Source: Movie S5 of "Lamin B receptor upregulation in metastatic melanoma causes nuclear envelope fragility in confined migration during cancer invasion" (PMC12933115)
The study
The authors squeeze cultured cells to a set height in a confinement device, mimicking tight tissue spaces, and test how LBR, an inner nuclear membrane protein with sterol reductase activity, affects the nucleus.

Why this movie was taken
It is a mutant add-back test in human 1205Lu melanoma cells. Endogenous LBR is depleted with siRNA against its 3'UTR, and an mCherry-tagged LBR is expressed (inverted grayscale, dark = signal; full-length mCherry-LBR localizes to nuclear envelope and ER). Four panels, left to right: full-length LBR; LBRdelTudor+RS, lacking the N-terminal lamin- and chromatin-binding domains; R583Q, a disease-associated point mutant without sterol reductase activity; 1402delT, not described in the main text. GFP-cGas (green) is a soluble cytosolic probe that binds DNA exposed to the cytoplasm, forming foci. Confocal images every 2 min, 0 to 56 min, before and after confinement to 3 µm (frames then labelled "Confined"). Arrowheads are author annotations for GFP-cGas foci. Scale bar 10 µm.

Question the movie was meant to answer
How do cells carrying each LBR version respond to confinement, as judged by nuclear appearance and the cGas signal?

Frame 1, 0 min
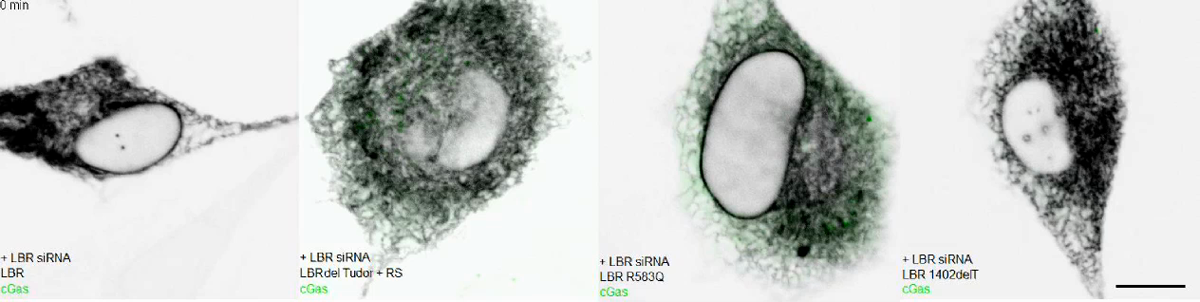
LBR sits in the inner nuclear membrane. Its nucleoplasmic N-terminus (Tudor and RS regions) grips B-type lamins and chromatin, while its multi-pass C-terminal domain carries sterol reductase activity for cholesterol synthesis. New LBR is made in the ER, diffuses through the continuous membrane around the nuclear pores, and is retained where it finds binding partners. Squeezing to 3 µm will flatten the nucleus and load its envelope; if it ruptures, cytosolic cGas can reach chromatin and concentrate there. In the study's siRNA movie, control nuclei gain cGas foci within minutes of confinement while the one LBR-depleted nucleus gains none. LBR may therefore promote rupture, and the add-back asks which of its activities does so.

The cells are still unconfined. Full-length LBR and R583Q both form a sharp, continuous nuclear rim as well as filling the ER, so losing catalysis does not prevent envelope retention. LBRdelTudor+RS stays mostly in the ER meshwork with little distinct rim, as expected without its tethers; its nucleus already looks indented, or is partly overlain by ER. The 1402delT product is also mainly in the ER with a weak rim. This frameshift removes the last three membrane helices of the reductase domain, and in HeLa cells the product is rapidly degraded [PMC4951196], so its strong signal here may reflect high expression.

No cGas focus marks any nucleus, so there is no sign of exposed DNA. GFP-cGas is diffuse to grainy in the two middle cells, with a few bright specks in R583Q's peripheral cytoplasm, but barely detectable in the outer two, where an absence of foci will be weaker evidence of an intact envelope.

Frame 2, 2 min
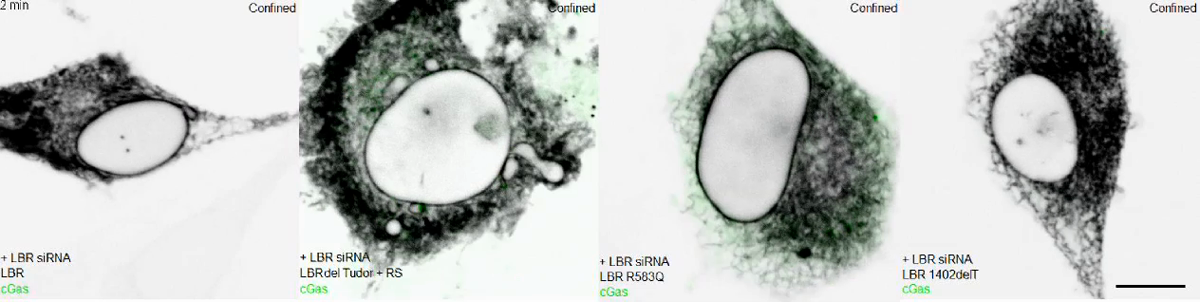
Confinement has flattened the nuclei, and each spreads sideways as its height is taken away. The LBRdelTudor+RS nucleus changes most in form: its indented outline becomes a broad, smooth oval, probably because squeezing pulled out folds and tensed the envelope. The visible profile of 1402delT grows by about half, full-length LBR by about a fifth and R583Q by about a sixth. Starting heights are unknown, and ER overlay hides part of some unconfined outlines, so these differences need not measure envelope resistance.

The flattened LBRdelTudor+RS nucleus now shows a clear rim, and 1402delT a thin one where the adjacent ER is sparse, so more of these mutants reaches the envelope than the unconfined view suggested.

The LBRdelTudor+RS cell is also the most disturbed, with compacted ER, a ragged periphery and several pale, membrane-bounded compartments against the nucleus. They are probably nuclear blebs; in the study's NLS-labelled control movie, similar blebs contain nuclear cargo. One small compartment at the lower rim has concentrated GFP-cGas at its edge, possibly on exposed DNA, but it carries no arrowhead, so rupture is unproven. The full-length LBR nucleus has also raised a small, rim-bounded bleb at the pole facing the thin process, without cGas. R583Q and 1402delT nuclei show neither bleb nor focus.

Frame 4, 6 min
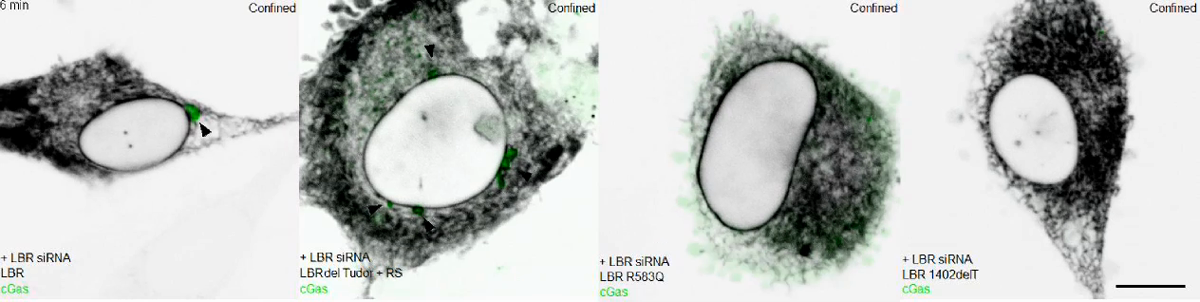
Two nuclear envelopes now rupture. In the LBRdelTudor+RS cell, four arrowheaded cGas sites lie along the rim by 4 min and persist at 6 min, so the unmarked signal seen earlier at the lower rim was probably an early breach. Most of the pale compartments have collapsed by 4 min, and some foci, notably the cluster on one flank, sit about where they touched the nucleus. That favours nuclear blebs that burst, leaving herniated chromatin for cGas to bind. One bleb on the upper flank leaves only a thickened patch of rim, with no cGas focus yet.

The full-length LBR nucleus shows the sequence more clearly: its polar bleb, small at 2 min, enlarges at 4 min with almost no cGas, then is compact and filled with cGas by 6 min. Restoring full-length LBR therefore goes with rupture, as in the study's undepleted cells and unlike its LBR-depleted one, though this cell has one site rather than several. The bright focus also shows that faint cytosolic cGas need not hide a rupture here.

R583Q and 1402delT nuclei keep continuous rims without foci. R583Q forms cGas-containing blebs at the cell edge, which are cytosol-filled plasma membrane blebs, not nuclear ruptures.

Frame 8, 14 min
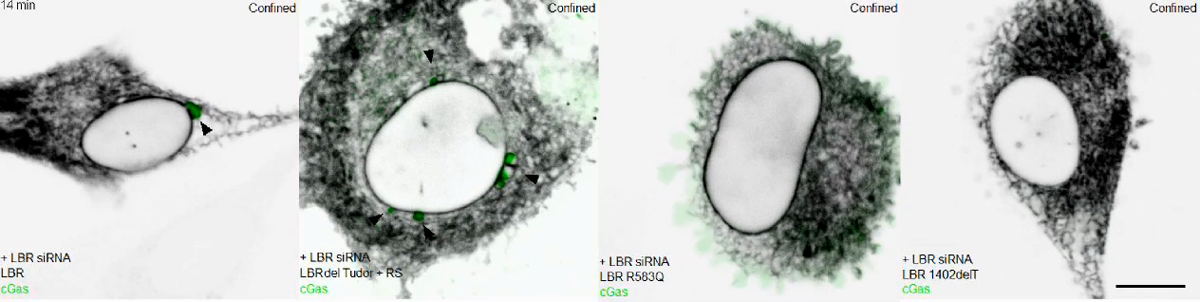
The nuclei have nearly settled into their flattened shapes, and rupture adds no clear new site on any of them between 6 and 14 min. Marked damage was thus concentrated in the first minutes of loading. The ruptured nuclei have lost about 6% of their profile area since 2 min, perhaps by leaking nucleoplasm, whereas R583Q regains its area after a dip and 1402delT widens slightly. The cGas foci stay put, as expected if cGas is bound to chromatin. Those on LBRdelTudor+RS brighten overall, so cGas is still being recruited, while the full-length LBR focus dims, through bleaching or loss of probe. Neither trend shows whether the holes have resealed.

The flank of the LBRdelTudor+RS nucleus keeps remodelling. Its compact cluster separates by 8 min into rounded lobes, some filled with cGas and others pale, and their filling changes from frame to frame. These herniations probably partly reinflate, or new small ones form beside them.

The R583Q nucleus remains free of foci while its cell surface blebs. LBR-bearing ER increasingly occupies the knobby protrusions, and a tiny cGas speck near the cell edge, present before confinement, lies away from the nucleus. The 1402delT nucleus is also unmarked.

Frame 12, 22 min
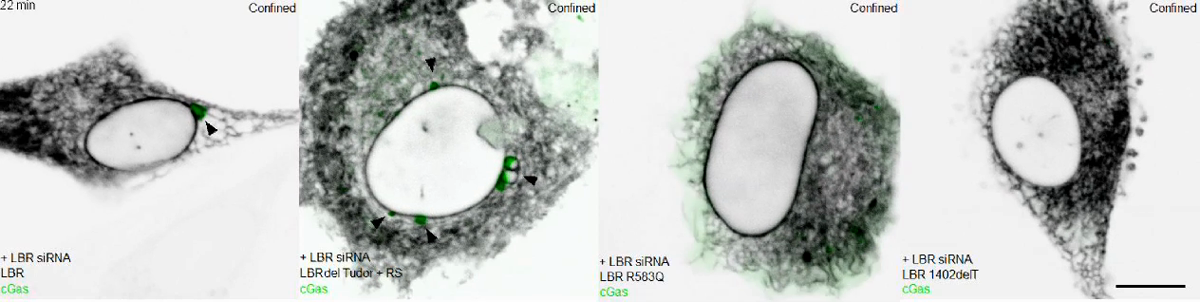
The R583Q cell replaces blebbing with a calmer, spread edge. Its knobby protrusions persist at 16 min, disappear largely between 16 and 18 min, and give way to a thin margin containing diffuse cGas, into which LBR-marked ER tubules extend as an open network. Probably cortical actin has reattached to the membrane and the cell now spreads by lamellar protrusion, with ER following, perhaps along microtubules; neither cytoskeleton is labelled. The nucleus stays free of foci, so restoring LBR without sterol reductase activity has not brought rupture in 20 min of sustained load.

No new arrowhead appears, but a faint, unmarked cGas spot is detectable from about 16 min on the upper rim of the LBRdelTudor+RS nucleus. It lies within about 1 µm of the base of a bleb that had collapsed by 4 min, so it may report slow cGas recruitment to an early injury. The flank lobes still fill and clear, nearly all cGas-rich at 16 min and again partly pale by 22 min. Just above them, a pocket present since 2 min indents the nucleus. Its cytosol-like, unfocused cGas suggests an envelope-lined infolding rather than exposed chromatin.

The 1402delT nucleus remains unmarked, while small LBR-positive knobs become more numerous along the cell edge.

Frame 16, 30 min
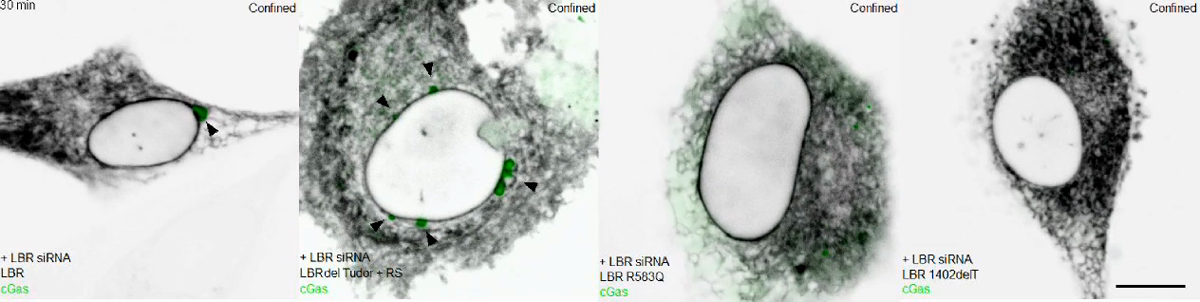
The fifth cGas site on the LBRdelTudor+RS nucleus is now marked, from 24 min, and persists to 30 min. Its signal was already faintly detectable from about 16 min, next to where an early bleb had collapsed, so the arrowhead probably dates recognition rather than a fresh failure. Cytosolic cGas may have reached a small amount of exposed chromatin slowly, though a delayed breach at this weakened spot remains possible. The older foci remain and have gained cGas overall, and the flank lobes are largely cGas-filled by 30 min.

The R583Q nucleus has relaxed toward a smoother outline: the side facing its dense ER, clearly indented before confinement and again near 8 min, is now only shallowly curved. Its rim stays continuous and free of foci, so the envelope deforms without detectable rupture. A few cGas specks persist in the peripheral cytoplasm, as before confinement, too far from the nucleus to report rupture. On the opposite side, the ER network opens further into the spreading margin.

Full-length LBR keeps its single, dimming focus; the 1402delT nucleus remains unmarked.

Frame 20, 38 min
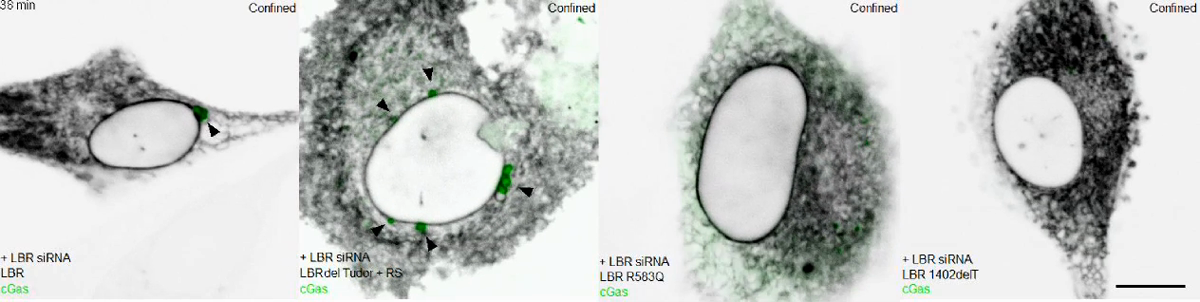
All four nuclei have reached a near-steady state under sustained load, with no new rupture sites between 30 and 38 min. The five marked sites on the LBRdelTudor+RS nucleus persist, and the faint fifth one brightens slightly, which supports a lasting, chromatin-bound deposit there rather than a passing fluctuation. Its flank lobes stay mostly cGas-rich, with a small pale lobe at the lower end, so that herniation is still remodelling. The full-length LBR nucleus keeps its single focus.

In the R583Q cell, several cGas specks are visible in the peripheral cytoplasm. Similar specks were present before confinement, and their distance from the intact rim argues against nuclear herniations. They could be protein aggregates, vesicles or cytosolic DNA bodies; nothing here distinguishes these. The nucleus keeps its shallow curve without focal cGas.

The 1402delT nucleus also remains smooth and unmarked, although its dim cGas still limits detection of small breaches.

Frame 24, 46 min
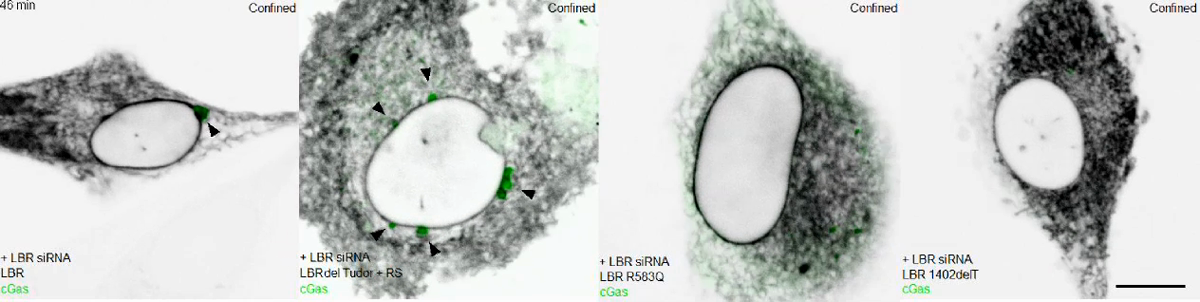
The confined nuclei remain in a steady state, and none gains a rupture site between 38 and 46 min. On the LBRdelTudor+RS nucleus all five cGas deposits hold their places on the rim; the faint fifth one roughly doubles in signal, and the flank lobes stay cGas-rich while their outlines shift slightly, so this herniation is still being reshaped. The notched pocket above them still holds only diffuse, cytosol-like cGas. Exposed chromatin would be expected to concentrate the probe by now, which strengthens the infolding interpretation. Full-length LBR keeps its single focus.

The R583Q envelope remains continuous and gently bent, without focal cGas. Two of its peripheral specks move only slightly over these 8 min; one stays bright while the other fades by 46 min, perhaps by leaving the focal plane or dispersing. They still lie far from the nucleus.

The 1402delT nucleus stays smooth with no focus on its rim.

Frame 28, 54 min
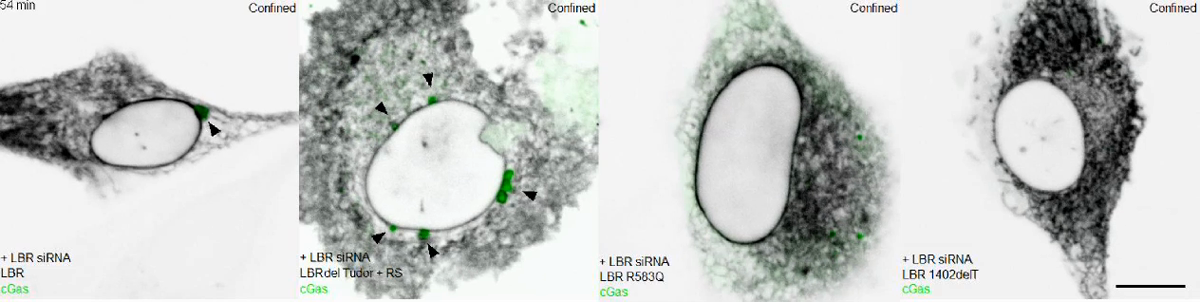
The nuclei hold their steady state to 54 min: no new rupture site appears, the five cGas deposits on the LBRdelTudor+RS nucleus and the single one on full-length LBR persist, and R583Q and 1402delT rims stay continuous and focus-free.

The 1402delT cell is still active at its surface. Small LBR-positive knobs along its edge change form every 2 min, and ER tubules reach into the thin margin beside the nucleus. By 54 min one curves into a loop around a pale, rounded space, probably ER lining a plasma membrane bleb. It lies outside the nuclear rim, so it is not a herniation. Faint LBR spots and streaks inside this nucleus keep their places, probably envelope invaginations.

R583Q's peripheral specks dim and brighten again, favouring focal drift over the dispersal I suggested.

In these single cells, rupture tracks catalytic competence rather than tethering. The isolated reductase domain is sufficient for cholesterol synthesis in HeLa cells while R583Q and 1402delT fail to restore it [PMC4951196], so the two nuclei that rupture carry the versions expected to be active, and the two that stay intact carry those that are not.

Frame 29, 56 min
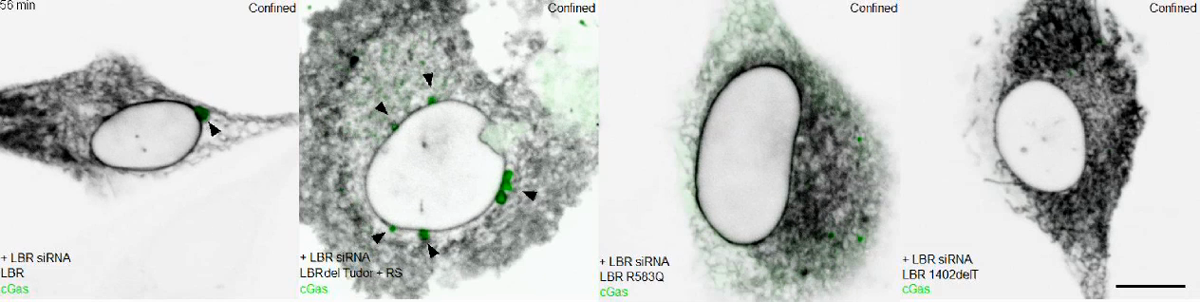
The nuclei end the recording in the same state, with one cGas deposit on full-length LBR, five on LBRdelTudor+RS and none on R583Q or 1402delT. The cytoplasm is still moving around them: in the full-length LBR cell, the ER meshwork rearranges within 2 min while the nuclear rim and two intranuclear LBR spots keep their form. ER remodelling thus continues beside a mechanically settled envelope, and the fixed spots are probably invaginations.

The end state fits sterol reductase activity promoting envelope fragility: rupture returns with the two versions expected to make cholesterol, and not with R583Q, which keeps its tethers and a strong rim. A published commentary on this study reports the same division, with reductase activity promoting fragility and the RS domain regulating deformability [PMC13352952]. The larger number of sites without Tudor and RS could mean that tethering limits damage once fragility is present, but it could equally reflect this cell's larger, initially folded nucleus. One cell per construct, with unknown starting heights, LBR levels and residual endogenous LBR, cannot establish either point, and dim cGas leaves small 1402delT breaches possible.

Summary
LBR spans the inner nuclear membrane, linking it to lamins and chromatin through its N-terminus and carrying a sterol reductase domain. Before confinement (0 min), full-length LBR and R583Q form sharp nuclear rims, while the other two variants look mainly ER-bound; no nucleus has a cGas focus. By 2 min confinement flattens all nuclei: the visible profile of 1402delT grows by about half, full-length by a fifth and R583Q by a sixth, and the indented LBRdelTudor+RS nucleus becomes a smooth oval. Rupture comes early. LBRdelTudor+RS has blebs at 2 min and four marked cGas sites by 4 min; full-length LBR has one polar bleb from 2 min that fills with cGas by 6 min. A faint fifth site on LBRdelTudor+RS, detectable from about 16 min and marked at 24 min, lies beside a collapsed early bleb. All the deposits persist to 56 min, brightening overall on LBRdelTudor+RS and dimming on full-length, which does not reveal whether the holes reseal. R583Q and 1402delT deform without nuclear foci. Around these settled nuclei, the ER and cell edges keep remodelling.

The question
Answered in direction, not in strength. Rupture follows the versions expected to be catalytically competent: full-length LBR (one site) and LBRdelTudor+RS (four, then five). It does not follow R583Q, which has weakened cofactor binding, or 1402delT, a truncation lacking part of the reductase domain and unstable in HeLa cells [PMC4951196]. In the study's siRNA movie the LBR-depleted nucleus also stays free of foci while controls rupture, so the active versions appear to restore fragility rather than fail to protect. This fits the published commentary, in which sterol reductase activity promotes envelope fragility and the RS domain regulates deformability [PMC13352952], and the study's cholesterol-lowering movies, where the treated nuclei carry no marked rupture. Here there is one cell per construct, with unknown starting heights and LBR levels and dim cGas in the 1402delT cell, so this movie alone does not establish the mechanism or whether losing the tethers adds sites.

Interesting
1. The fifth LBRdelTudor+RS deposit becomes detectable some 12 min after the adjacent bleb collapsed, then brightens to the end. A small early breach may recruit cGas slowly, or a weakened spot may fail late. Moderate confidence in the link to the bleb. Test: z-stacks with an NLS reporter, which would also time resealing, in many cells.

2. A pocket in the same nucleus, enclosed at 6 min and an open notch by 30 min, holds diffuse cGas without a focus. It is probably a cytoplasm-filled infolding, perhaps excess membrane that flattening failed to smooth out. Moderately confident. Test: lamin and DNA labels, then correlative electron microscopy.

3. Between 2 and 14 min the two ruptured nuclei lose about 6% of their profile area, while R583Q recovers from a dip and 1402delT grows by about 9%. Leaking nucleoplasm could relieve pressure in the ruptured nuclei; tilt or focal change could also contribute. Low to moderate confidence, in four cells. Test: nuclear volume in three dimensions with an NLS reporter, comparing ruptured and intact nuclei.

